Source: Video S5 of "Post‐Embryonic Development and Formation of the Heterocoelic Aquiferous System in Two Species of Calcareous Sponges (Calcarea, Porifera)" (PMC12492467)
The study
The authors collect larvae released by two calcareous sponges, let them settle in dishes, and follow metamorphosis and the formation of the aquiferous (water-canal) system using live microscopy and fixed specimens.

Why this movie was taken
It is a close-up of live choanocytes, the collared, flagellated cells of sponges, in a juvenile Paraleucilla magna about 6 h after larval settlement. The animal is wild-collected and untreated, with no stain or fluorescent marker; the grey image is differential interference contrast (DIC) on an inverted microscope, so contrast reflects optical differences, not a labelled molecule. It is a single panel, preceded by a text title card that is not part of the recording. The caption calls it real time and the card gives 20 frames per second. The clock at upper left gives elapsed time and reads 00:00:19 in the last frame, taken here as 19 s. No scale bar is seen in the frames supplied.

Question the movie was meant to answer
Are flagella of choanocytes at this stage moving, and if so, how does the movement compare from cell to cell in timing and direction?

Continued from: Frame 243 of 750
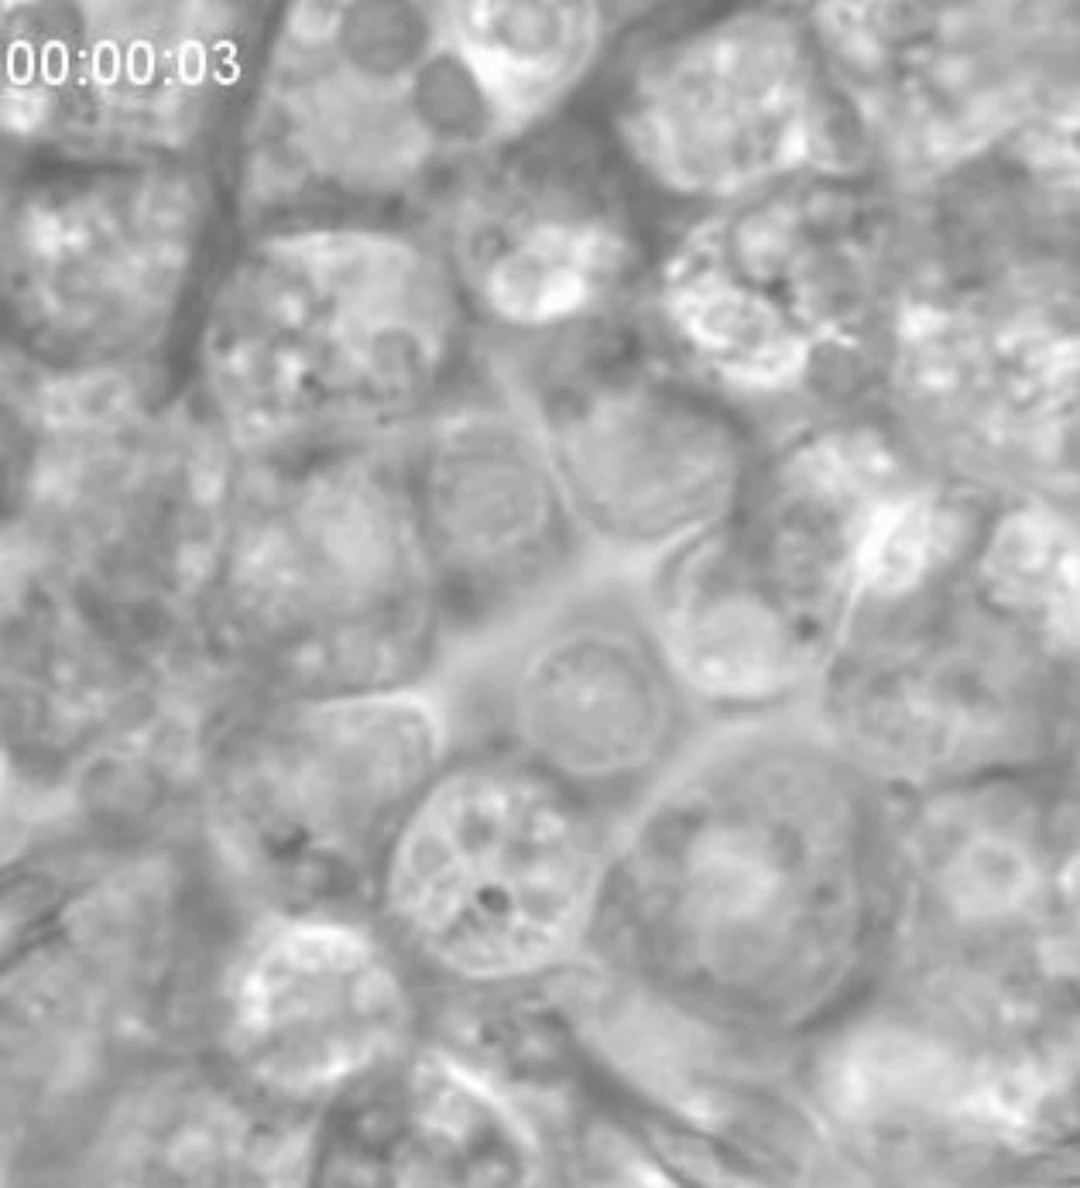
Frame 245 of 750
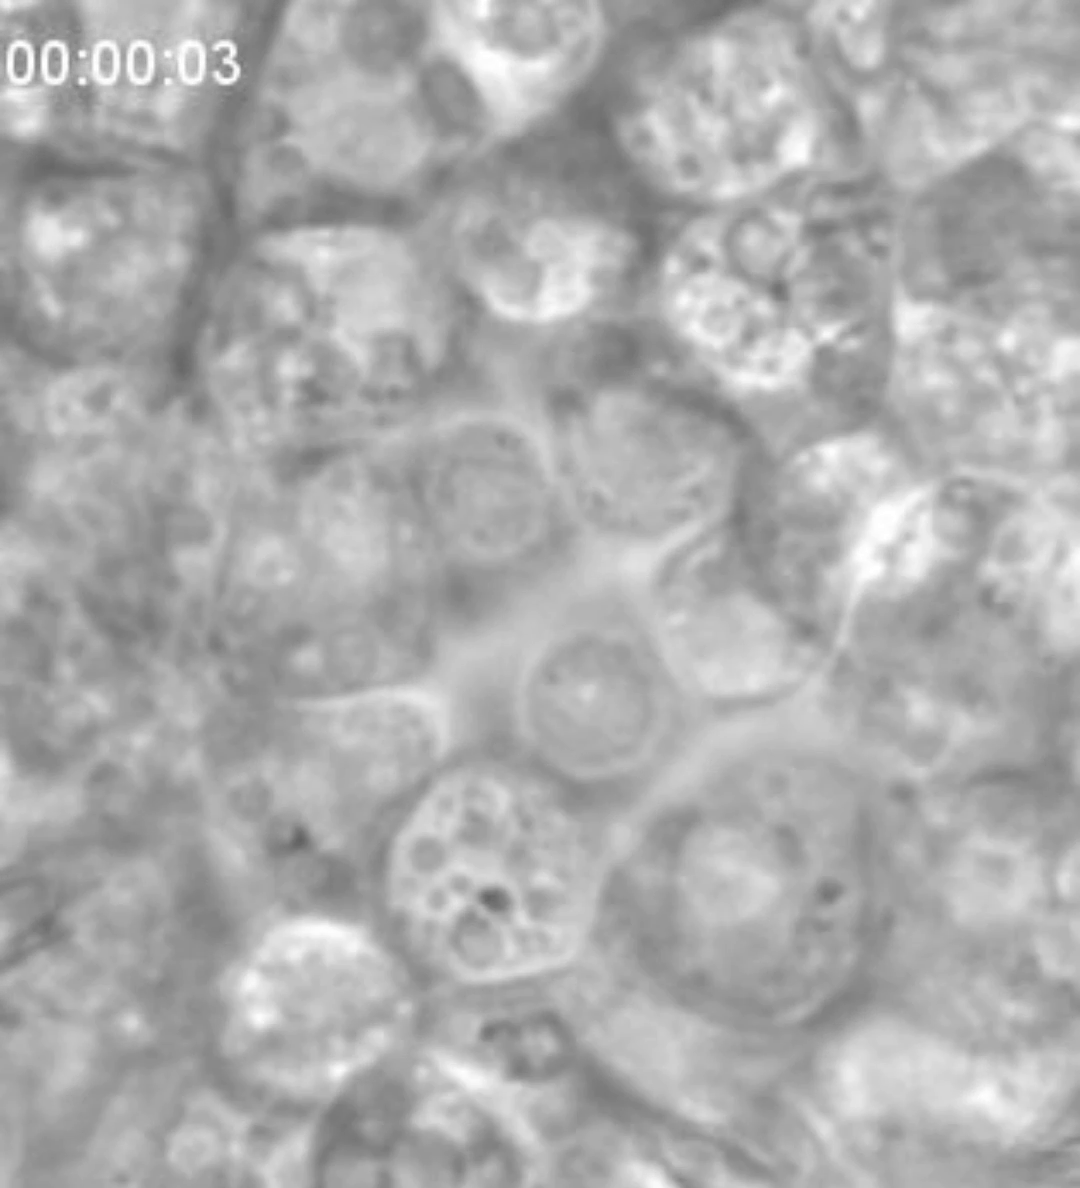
The tissue holds its arrangement over about a tenth of a second, and a small focus step brings cell interiors into view. Vesicles sharpen together in several separate cells while the cleft and cell outlines stay put, which is too fast and too widespread for the cells to have made or moved them.

The large inclusion-filled body now looks more like one cell than a cluster: a single rimmed, round body, probably its nucleus, sits in the middle with a few vesicles around it. Its neighbour is instead packed with smooth round vesicles of mixed sizes, perhaps remaining larval reserves, so cells side by side seem to differ in their contents.

The thin line I left open as a possible flagellum now curves smoothly into the lower margin of the cell beside the cleft, so it is more likely a cell edge. The double-rimmed body keeps its bright centre, which still fits a nucleus with a nucleolus. No beating flagellum can be followed yet.

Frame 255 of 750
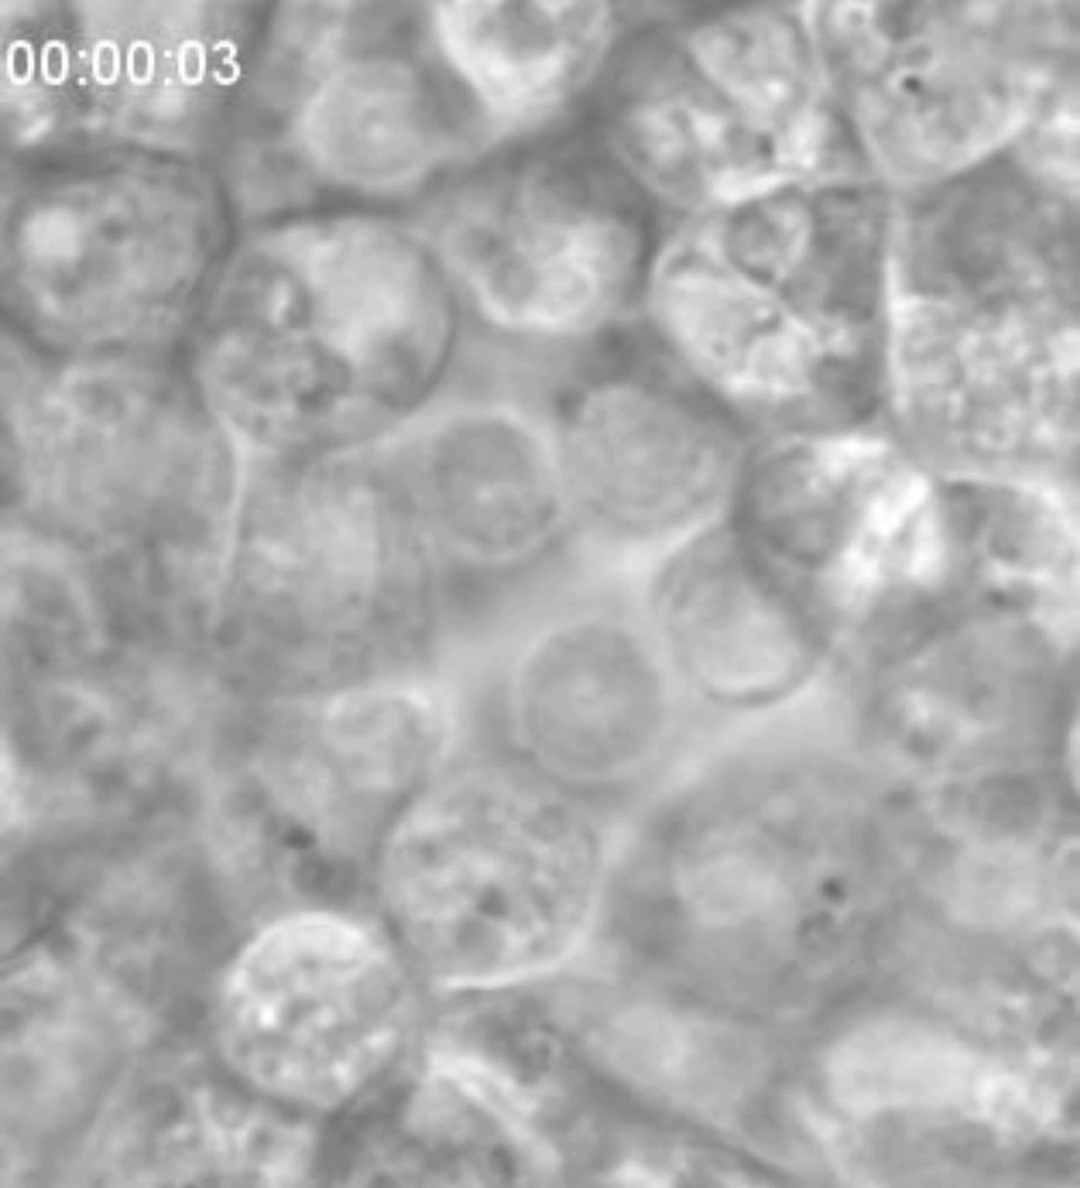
The cells keep their places over this third of a second, and a focus step early in the interval reaches a level where they look more rounded and separate, with the pale space still running between them. Rims sharpen in distant cells together, then stay almost unchanged, so the cells themselves did not round up.

The upper neighbour of the cleft now shows a clear round body with a thin rim and fine texture, much like the double-rimmed one below it. Similar bodies in adjacent cells strengthen the idea that these are nuclei. The lower body's bright centre has softened into a broad pale patch, which could be the edge of a nucleolus leaving focus; a flagellar base or a collar seen end-on is not excluded.

A thin line now descends from the vesicle-rich cell above the left side of the cleft. It holds its position for at least a tenth of a second, so it is probably a cell border; a resting flagellum is possible. No beat can be followed yet.

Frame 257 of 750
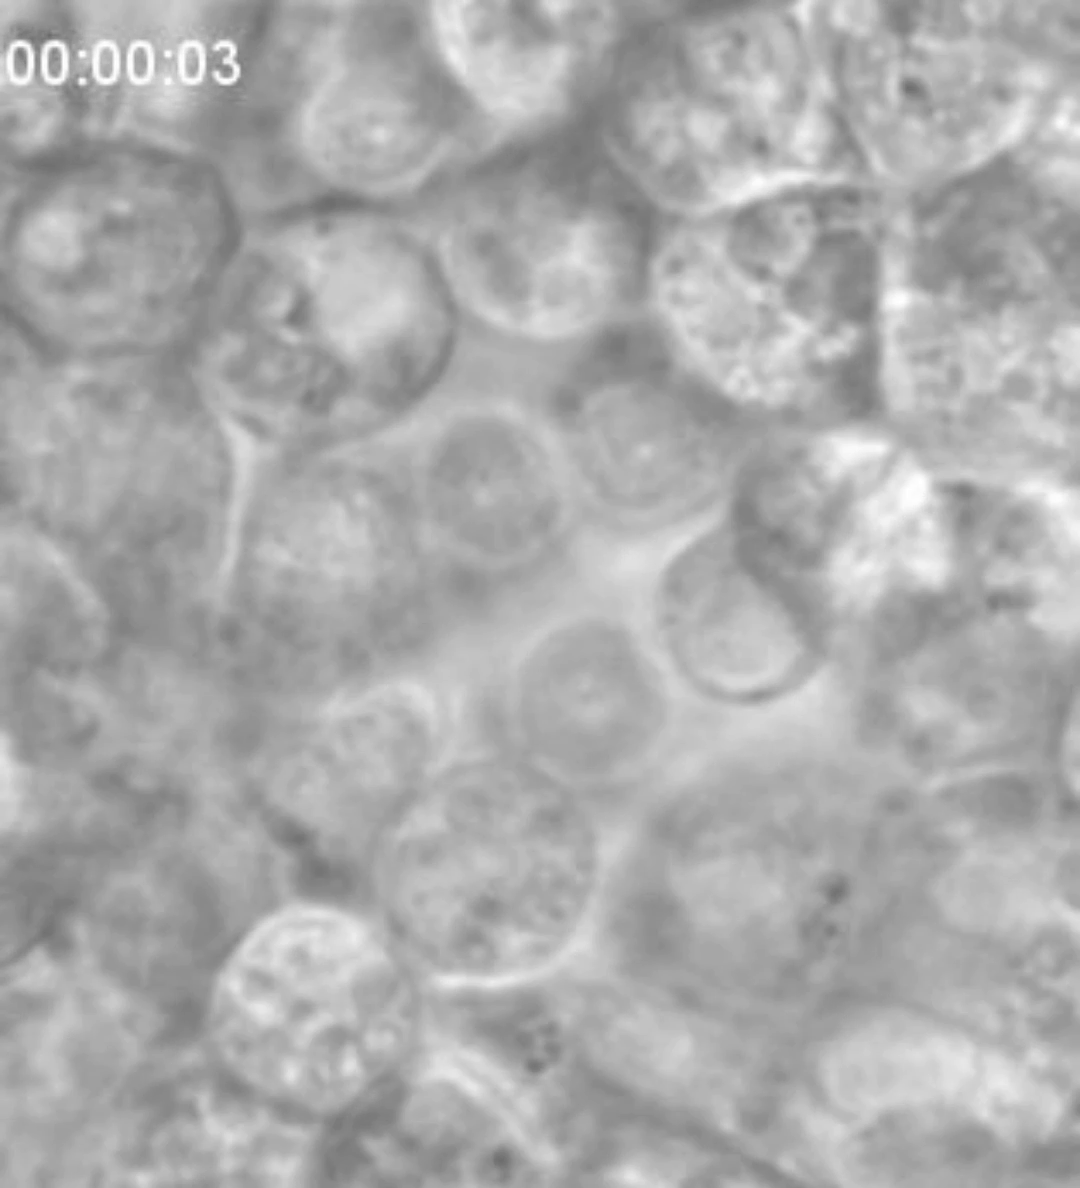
The cells hold their arrangement, and a focus step of less than a tenth of a second reaches a level where several share one internal plan. The double-rimmed body below the cleft regains a compact bright centre, and the rounded cell to the upper right of the cleft now shows a similar central spot within faint concentric rims. A cell farther up shows one too.

A nucleus with a single nucleolus would give this pattern. So would a choanocyte viewed from its top, with the flagellum cut across as a dot inside the rim of the cell or collar, and pale space now seems to lie directly against the lower ring. The spots appear as focus moves past the nucleus-like bodies, where calcaronean choanocytes should carry the flagellar base, so I no longer favour nucleoli. Two frames this close together cannot show whether the spots swing.

The line left of the cleft broadens where it meets the vesicle-rich cell and keeps its course, so it is more likely a cell border or intercellular gap. Beating remains untested.

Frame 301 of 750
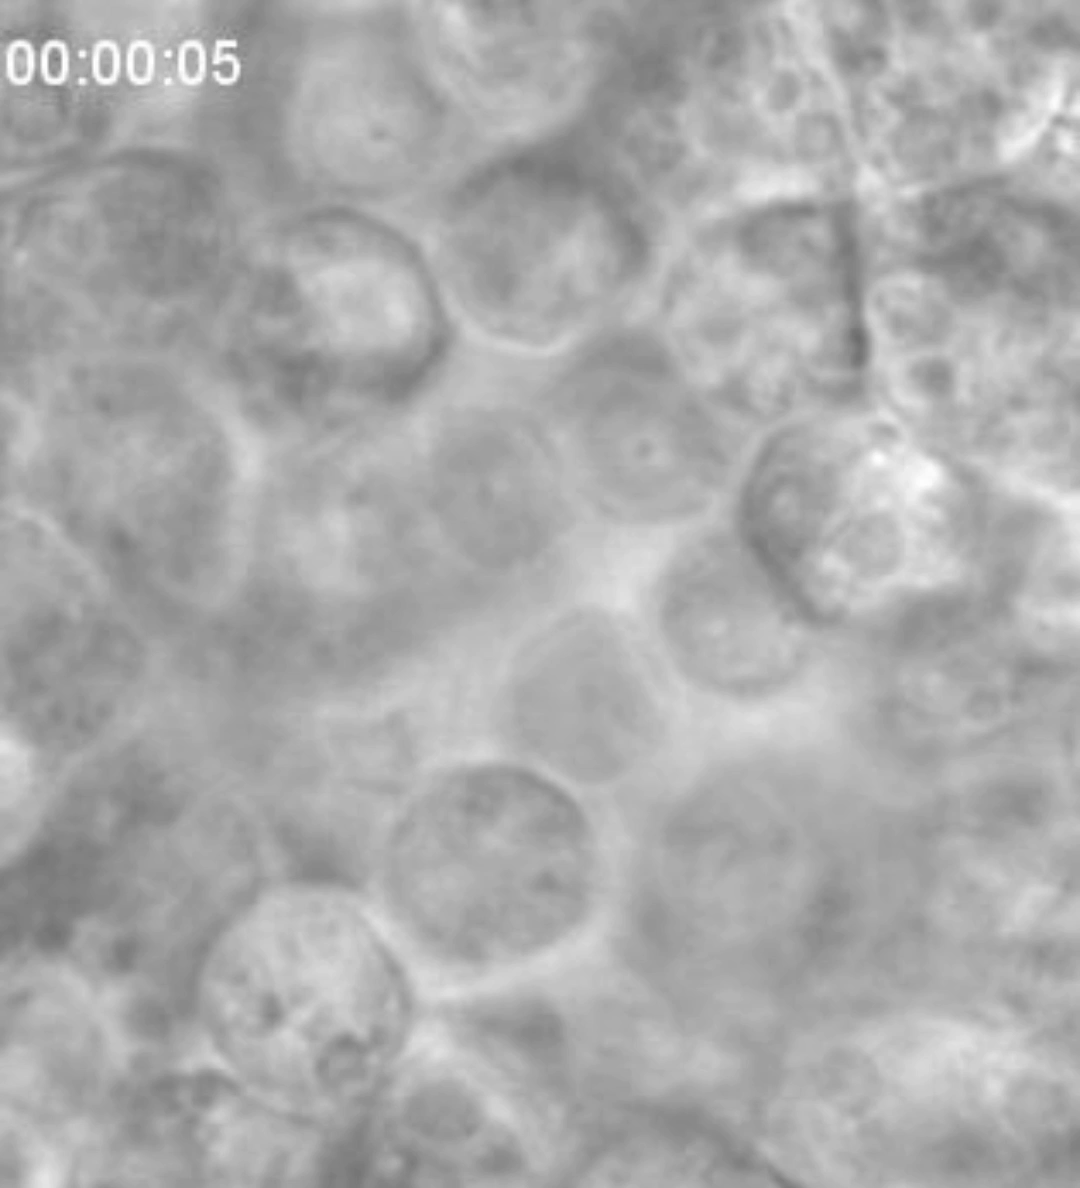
The choanocytes' flagella are beating. Focus rests near one level for most of this 1.5 s, and the small central spots swing to and fro while the cells that carry them stay still. In the four-sided cell the spot shuttles across roughly a fifth of the cell's width, and in the cell below the cleft over up to about a third. Spots in the upper neighbour, in a cell left of the cleft and in one farther up also shift. Nucleoli or granules would not swing this fast and stay centred, so these are flagella seen nearly end-on, close to their bases. The bodies met just before them in depth are therefore probably apical nuclei, as expected in calcaronean choanocytes.

Neighbours already look independent, since their spots move at different moments and their tracks point in different directions. The faint rims could be cell tops or collars; microvilli are not resolved.

In the last fifth of a second focus steps onward, and the body below the cleft loses its bright centre and double rim. The line left of the cleft and the straight edge in the granular tissue never swing, as expected of a cell border and a spicule.

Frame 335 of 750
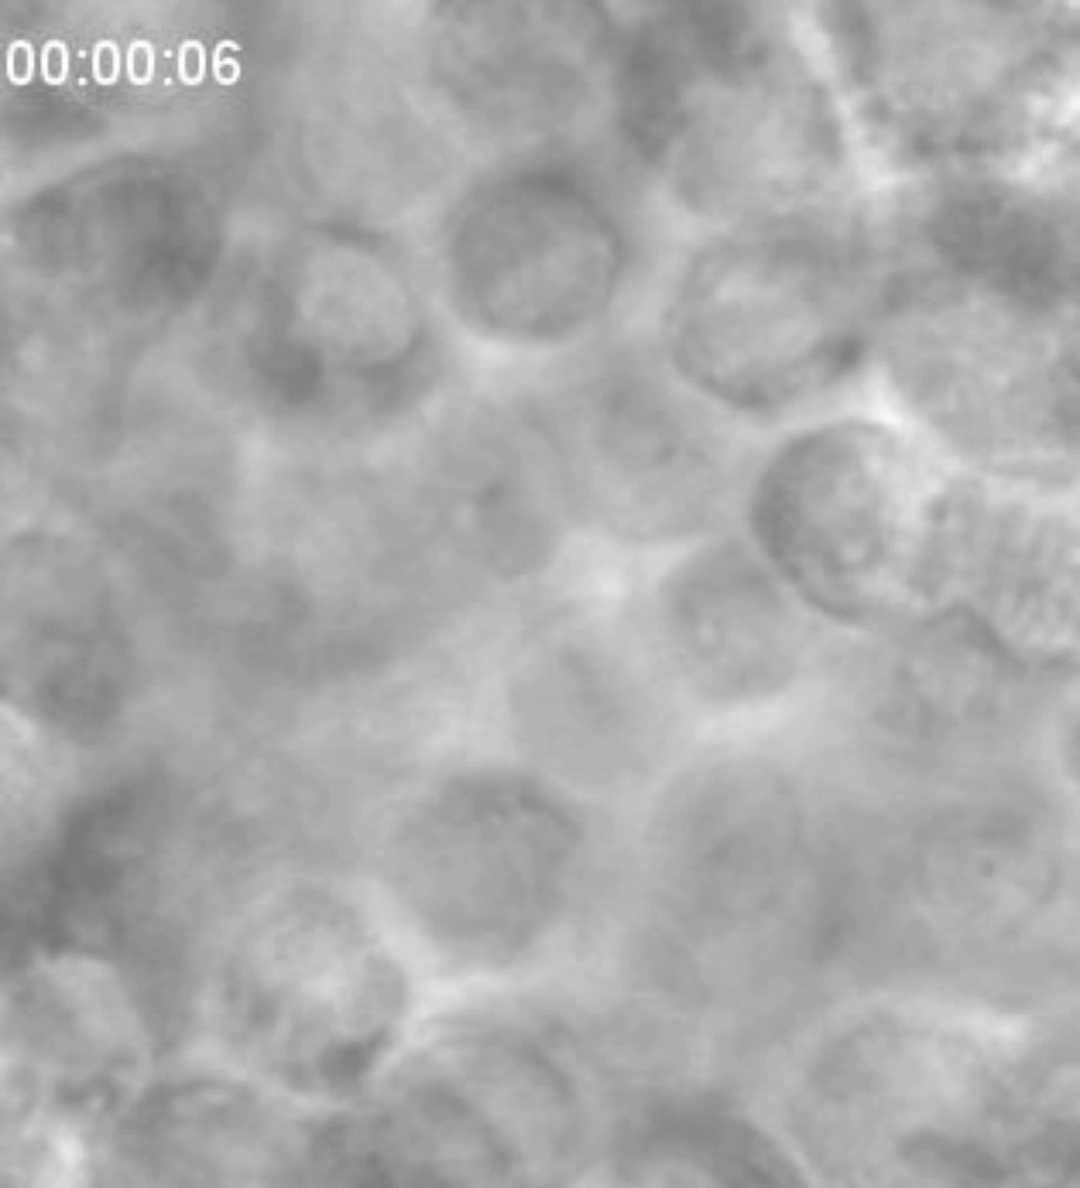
The flagella keep beating as focus sweeps along them, away from the cell bodies, for about 1.1 s. In the cell below the cleft the central dot gives way to a short dark streak that shifts within the outline, as an obliquely lying shaft would. The spots in the four-sided cell and its upper neighbour go on swinging, and the cell to the lower right of that neighbour gains a tiny ring whose centre soon begins to waver. Different flagella enter the plane at different times, so the cells probably sit at different heights or tilt differently.

The cells themselves keep their places. Vesicles fade from the granular cells until smoother outlines remain, which suggests that reserves lie toward one end of each cell. Two large granular cells now show a pale wedge between them.

The straight edge between the granular cells fades along its length to a compact spot that hardly shifts. A tilted, stationary rod leaving focus, probably a spicule, would do this, and its stillness contrasts with the moving flagella.

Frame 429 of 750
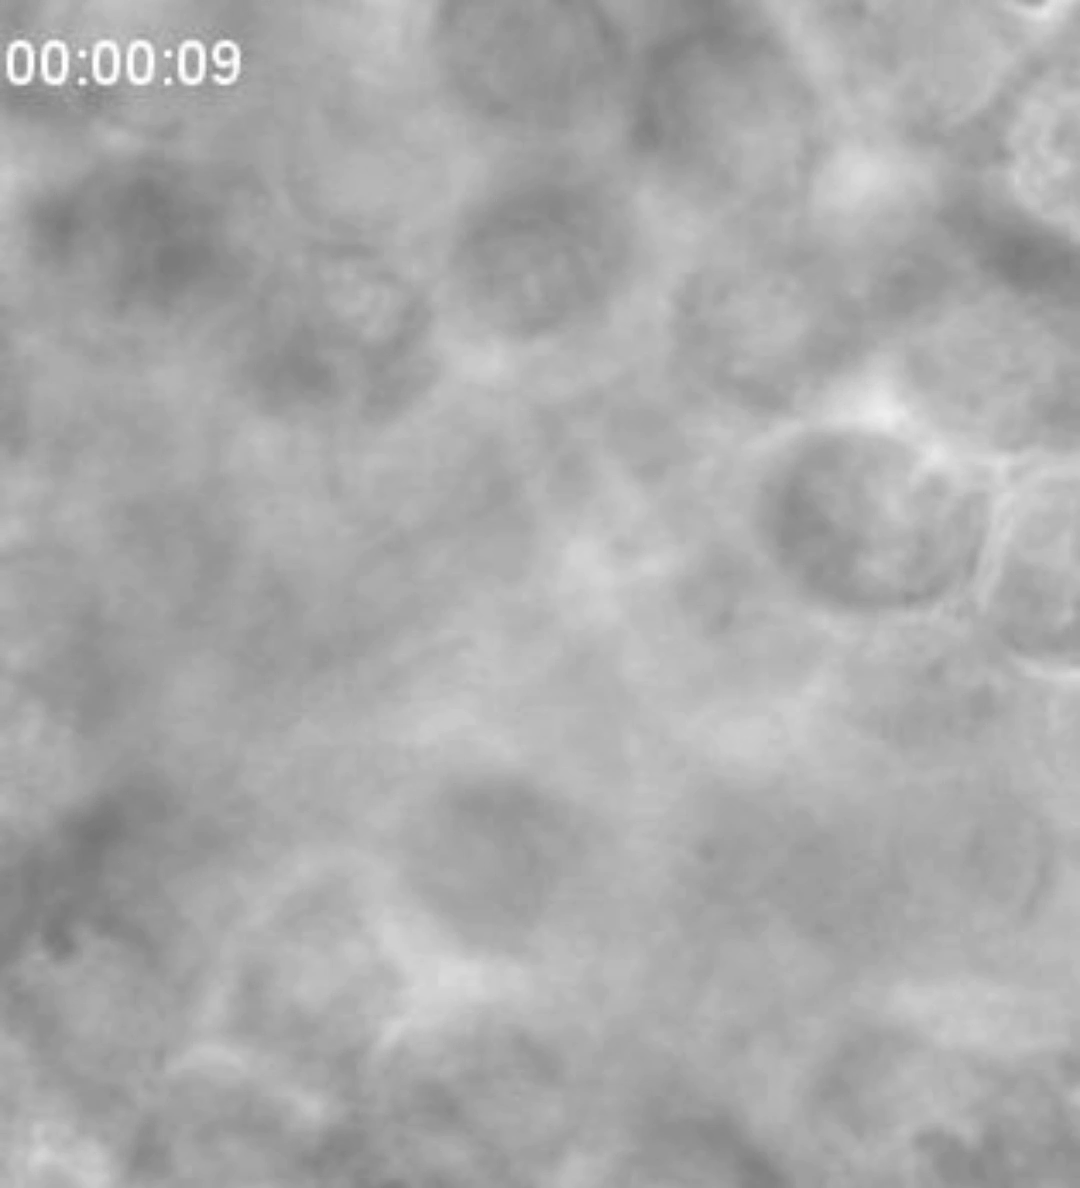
The choanocytes are driving their flagella out of step. With focus now past most cell bodies for about 3 s, at least a dozen short bands flicker repeatedly between and over the central cells while the cell outlines stay still. Each band is about a cell's width long, and dark and bright bends slide along it.

Neighbours differ in tempo. The band at the four-sided cell and the one to the lower right repeat about one and a half times a second, the upper neighbour's between three and four, one left of the cleft nearly five, and the one below the cleft at least seven. At 20 frames per second these rates may be aliased, as demosponge choanocytes beat at about 11-26 Hz [PMC11962469]. Aliasing cannot, however, make equal steady rates look unequal, so the cells are not synchronised. They also differ in direction: the bands at the four-sided cell and below the cleft lie nearly at right angles.

The right-hand granular cell emerges as a full rounded body, with a still pale strip against its neighbour, probably a border or gap. The fine ridges seen beside it disappear; they could be a folded surface or microvilli, but no collar can be recognised.

